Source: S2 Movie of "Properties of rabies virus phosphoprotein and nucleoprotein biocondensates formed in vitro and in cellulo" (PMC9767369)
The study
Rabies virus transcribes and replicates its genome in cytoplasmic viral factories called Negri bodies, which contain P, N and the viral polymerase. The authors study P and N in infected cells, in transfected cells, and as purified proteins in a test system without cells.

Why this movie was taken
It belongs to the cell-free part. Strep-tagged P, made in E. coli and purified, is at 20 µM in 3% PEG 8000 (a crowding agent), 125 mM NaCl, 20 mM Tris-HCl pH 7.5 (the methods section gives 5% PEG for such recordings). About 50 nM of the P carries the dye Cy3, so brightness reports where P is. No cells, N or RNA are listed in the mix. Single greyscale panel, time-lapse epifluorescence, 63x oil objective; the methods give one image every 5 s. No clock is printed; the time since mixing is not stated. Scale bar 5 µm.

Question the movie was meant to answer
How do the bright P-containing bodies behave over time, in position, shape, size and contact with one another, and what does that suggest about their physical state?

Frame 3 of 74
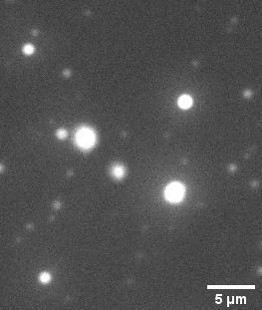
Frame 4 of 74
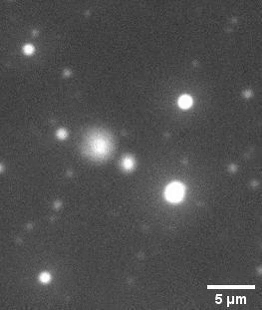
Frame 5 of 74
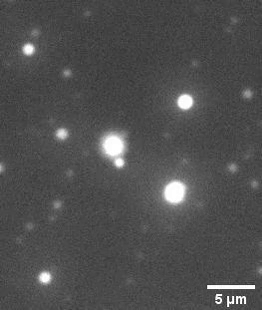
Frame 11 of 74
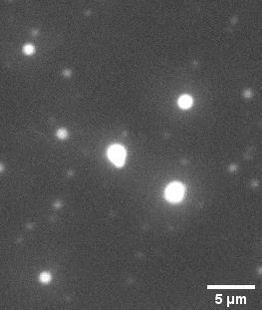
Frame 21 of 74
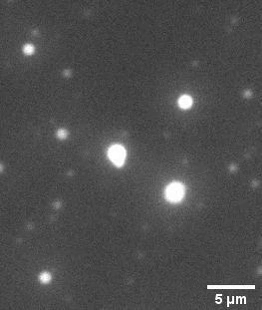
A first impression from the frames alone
The two arrests with visible sites both happen at another P droplet, while several passes near bare surface do not stick. In the frames, mobile droplets come into or near sharp focus away from partners at about frames 3, 42-43, 44, 48 and 68, and move on. The two fully visible arrests occur when a mobile droplet meets another one, although droplets cover only a small part of the field. Inference: P-P adhesion between droplet surfaces may capture droplets more effectively than glass does, so the partner may be the sticky site. Limits: in the first pair the smaller body had itself been mobile and seems to stop just before or at contact; being in focus does not prove touching glass; the corner droplet also stops at a site that is cut off.

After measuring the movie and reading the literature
Drifting protein droplets mostly stop alone
Both fully visible stops in this small movie happen beside another droplet, but in the paper's wide-field movie of the same mix 119 of 130 droplets stopped away from any moderately bright partner, and stops at contact were no more common than random landing predicts, so the idea that droplets capture each other better than the surface does is not supported.

Droplets of purified rabies P protein sink and drift through the focal plane, and some stop. The first reader saw that both fully visible stops are beside another droplet and proposed that droplets may capture one another better than glass.

The decisive test, stopping per confirmed touch, cannot be run: no movie has depth data, and no passivated glass was filmed. What follows counts places and in-focus visits.

The stops are real, 2 of 2. Two mobile droplets meet at frames 5-6 and the joint body keeps its place and non-round outline (aspect about 1.24) to frame 74; another halts at frame 50, about 0.7 um from a dim settled body. Drift is at most 0.3 px and no frame repeats. But the first is a meeting of two swimmers, a third stop at the corner has no partner in its visible part, and droplets also pass settled ones without stopping. Of 35 settled spots, 21 stand more than 1 um clear of others. A newcomer would touch a partner over 13-18% of the field, not the 3.8% footprint.

The wide-field sedimentation movie S1 gives 130 lasting arrests. Eleven touch a moderately bright settled partner and 119 do not. Because the detector finds fewer arrivals at contact (71%) than on bare surface (97%), I planted 8521 random arrivals: the corrected expectation is 9.3, ratio 1.18 (95% range 0.60-2.04). Counting dim partners gives 18 against 13.5 (p=0.13); only bright ones, 7 against 6.3.

Two measurements lean the other way. At the loosest focus criterion 9 of 16 visits at contact end in arrest, against 89 of 304 on bare surface (p=0.047); with the strictest it is 3 of 7 against 47 of 117. An early count showed an excess (33 of 157 against 19.7), which disappeared once hovering newcomers were no longer taken for partners. A preference of up to about twofold is therefore not excluded.

In S3 bodies that touch keep moving, and the final stop is at a site with no visible settled partner.

The simplest account is that the surface captures sinking droplets wherever they land, and that two events in a field used to show a fusion are too few to say otherwise; Fig 4G presents the first pair as that fusion. Seen: the places of arrest. Inferred: that the glass does the capturing, a known difficulty with condensates (PMC10888978). The conclusion covers P droplets in these recordings only.

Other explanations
1. Droplets capture better than glass (first reader). For: 2 of 2 in S2; all three corrected touching ratios lie slightly above 1 (1.11-1.34); loosest per-visit test 9/16 against 89/304 (p=0.047). Against: none of those ratios differs from 1 and widening the contact margin brings them to 0.81-1.06; 119 of 130 arrests are away from partners. About 12% for a real, modest (under about 2-fold) effect; a dominant effect is excluded in S1 only.
2. The merged pair in S2 stopped because the larger body sank to the glass, contact being incidental. For: it goes from blurred to sharp at frames 4-6; in S3 touching bodies keep moving and stop later without a visible partner. Against: 5 s sampling cannot order the steps; n=1. Compatible with the best explanation.
3. Arrest B is overlap in projection, each body stuck separately to glass. Centres 0.7 um apart, blur and saturation, no depth. Cannot be excluded.
4. Editing, drift or repeated frames: rejected.

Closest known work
Nearest opened: PMC10888978, which states that condensates adhere to glass, that common passivation is often insufficient, and that on well-passivated glass they move and rotate until anchored. Same: capture by the surface. Different: other proteins; no count of landings at droplets against bare surface. PMC9767369 (source, opened): shows arrest A as fusion and S1 as sedimentation. Left as new: only the S1 landing count for rabies P, an expected result. Abstracts only, not opened: PMC10586374 and PMC11145189 (passivation), PMC8924231 and PMC11788481 (slowed or arrested fusion; relevant to the non-round pair, not to capture).

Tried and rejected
A first S1 count, with blurred hovering newcomers allowed as 'partners', gave an excess at contact (33 of 157 against 19.7, p=0.005). Example panels showed faint blurred halos at some arrest sites before arrival; requiring the partner to be present and compact 7-18 frames earlier removed the excess. A first planting test showed contact arrivals are under-detected (61-93% against 99-100%), which made the plain random null too generous to my reading; it was replaced by a detection-corrected null. One script returned no output and was rewritten. Template matching of S2 in S1 gave weak, inconsistent matches (0.57-0.62), so no shared field was shown. The S1 frame interval is not printed; no rate in time is claimed. Planted droplets are added light and do not model merging.

